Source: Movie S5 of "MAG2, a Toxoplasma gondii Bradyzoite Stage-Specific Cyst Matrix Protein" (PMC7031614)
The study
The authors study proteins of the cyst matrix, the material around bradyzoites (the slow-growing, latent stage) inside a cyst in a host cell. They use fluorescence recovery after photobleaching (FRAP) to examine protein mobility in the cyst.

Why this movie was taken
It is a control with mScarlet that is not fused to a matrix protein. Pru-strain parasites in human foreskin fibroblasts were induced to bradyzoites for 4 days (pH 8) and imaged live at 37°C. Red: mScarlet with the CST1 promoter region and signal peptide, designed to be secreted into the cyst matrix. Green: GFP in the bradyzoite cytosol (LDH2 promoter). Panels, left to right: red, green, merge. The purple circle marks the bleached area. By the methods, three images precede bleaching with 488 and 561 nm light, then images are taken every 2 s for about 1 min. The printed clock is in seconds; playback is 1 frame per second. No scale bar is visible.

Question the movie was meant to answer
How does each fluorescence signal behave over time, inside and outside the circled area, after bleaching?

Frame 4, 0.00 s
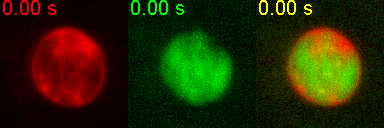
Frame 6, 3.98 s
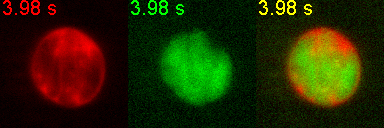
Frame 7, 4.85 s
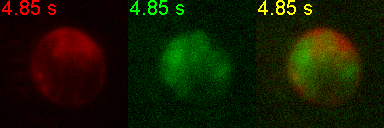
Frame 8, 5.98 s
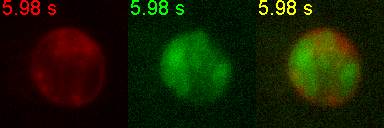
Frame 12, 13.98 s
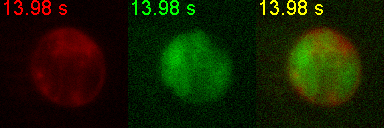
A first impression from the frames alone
Cytosolic GFP evens out locally beside the target, as if within one parasite or a connected pair. Frames: after the bleach this flank has a bright GFP focus at the end away from the target and a dim end toward it. The focus fades mostly over about 4 s while the dim end brightens, until the gradient is nearly flat. The far flank keeps its GFP meanwhile. Paired loss and gain is hard to explain by dye recovery, which should only brighten. Established: GFP cannot cross plasma membrane, and another study reported two-by-two connections in young in vitro cysts [PMC5477499]. Inference: GFP is mixing inside one partly bleached bradyzoite or through a bridge to a partner or forming daughter. The frames cannot separate these.

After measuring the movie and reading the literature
Bleached parasites even out their GFP locally
In one bleached Toxoplasma cyst, a bright spot beside the target lost green protein over several seconds while the dark area beside it gained about the same amount, as expected if the protein was mixing inside one parasite or a joined pair.

What cannot be tested comes first. No membrane is marked, there is one plane and one image per 2 s, so one parasite cannot be told from a joined pair.

A bleach circle laid over packed bradyzoites cuts through some of them. Soluble GFP should then even out inside each cut parasite, and only there unless parasites are joined. On one flank of one cyst the pixels fit this. After frame 8 the end away from the circle falls from 102 to about 80 grey levels while the end in the circle rises from 39 to about 50, with time constants of 3.5 +/- 0.8 and 3.1 +/- 1.1 s at the strongest spots. In a band along the flank the bright half loses 2280 units, the dim half gains 2115, and the total is unchanged within noise. The band converges to one ratio, 0.41-0.44, while the far flank stays near 0.86. Late frames show no such change and drift is subpixel.

One correction: between frames 7 and 8 both ends, and nearly the whole cyst, brighten together. A GFP dark state probably contributes. The exchange is seen only from frame 8.

Several results limit the claim. The rest of the circle also fills, with no partner that loses GFP, and the band total is briefly higher in frames 9-10. Dye recovery or exchange out of plane therefore also operates. Paired change within one body repeats in 0 of 3 other GFP movies. S1 has a clear fading spot, but the end of its own lobe does not reliably gain; the filling is mainly in and beside the neighbouring lobe. Spots in S2 and S4 do not survive as strongest on a relative-change map.

One partly bleached bradyzoite is the simplest explanation. A joined pair remains plausible: an earlier study found bradyzoites connected two by two in cysts of day 1 to 6, and this cyst is day 4. Slow exit from a nucleus is my own untested idea and is weakened by the 7.6 px offset from the nearest bright spot. The seconds-long kinetics hint at a restriction, but pixel size and diffusion coefficient are assumed, and the profile shape decides only at frame 8.

The source plots GFP only inside the circle and shows this cyst at 0, 5, 32 and 56 s. It does not discuss this local loss in the passages read.

The observation is real in this cyst. Its cause is local mixing, with the route open. It is largely expected, so interest is low.

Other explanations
1. Bridge to a partner or forming daughter, about 0.3. For: PMC5477499 found bradyzoites connected two by two in day 1-6 in vitro cysts, and this cyst is day 4; kinetics may be restricted. Against: no two bodies resolved; published tachyzoite exchange is slower (about 20 s to 1 min).
2. Slow exit of unbleached GFP from a nucleus, about 0.15 (my inference, untested). For: a compact excess at frame 8 (Gaussian AICc 19, step 27, half cosine 38). Against: frames 9 and 10 do not discriminate; in the main movie the nearest pre-bleach maximum is 7.6 px away. The match to bright spots in S1, S2, S4 was biased by using raw differences; on relative change it holds only in S1 (1.0 px).
3. GFP dark-state recovery: a likely contributor to the shared frame 7-8 rise and the unpaired filling (PMC4169462), but cannot make the bright end fall. As sole cause under 0.05.
4. Focus shift or movement, about 0.05 in the main movie: drift subpixel, red not in step, spot contrast returns to pre-bleach (1.38, 1.37). Not excluded for the S2 and S4 spots.
5. Imaging bleach: far flank flat.
6. Out-of-plane exchange, about 0.1 as main cause: no 3D data, but the balanced band total speaks against it.

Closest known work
PMC5477499 (opened) is nearest: GFP FRAP in ME49 cysts; bradyzoites connected two by two day 1-6, then disconnected; in tachyzoites, recovery in about 1 min as neighbours fall. Same: matched GFP gain and loss, early in vitro cysts. Different: one whole parasite bleached, other strain. Left as new: only a balanced local gain and loss on one flank of one Pru cyst.
PMC5375643 (opened): actin-dependent GFP exchange between tachyzoites, about 20-30 s.
PMC9103881 (opened): review of the basal cytoplasmic bridge.
PMC4169462 (opened): GFP photoswitching artefacts in FRAP.
PMC7031614: source, opened.

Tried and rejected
- My first claim that pairing is clear in S1 and S4: withdrawn after lobe-by-lobe traces and a relative-change map.
- My first claim that fading spots sit on pre-bleach bright spots in three movies: biased selection; holds only in S1.
- My first statement that mass balance is not closed: true cyst-wide, but the flank band itself closes within noise. The band axis was drawn by eye.
- Neighbouring unbleached cyst as control: S1 is steady over frames 8-13 (0.956-0.962); S4 fluctuates (0.946-0.993), so S4 is less reliable.
- Frames 7-8 as mixing: rejected, nearly the whole cyst brightens.
- Bridge against single cell by profile shape: unresolved.
- Searches on nuclear GFP leak: nothing directly relevant.

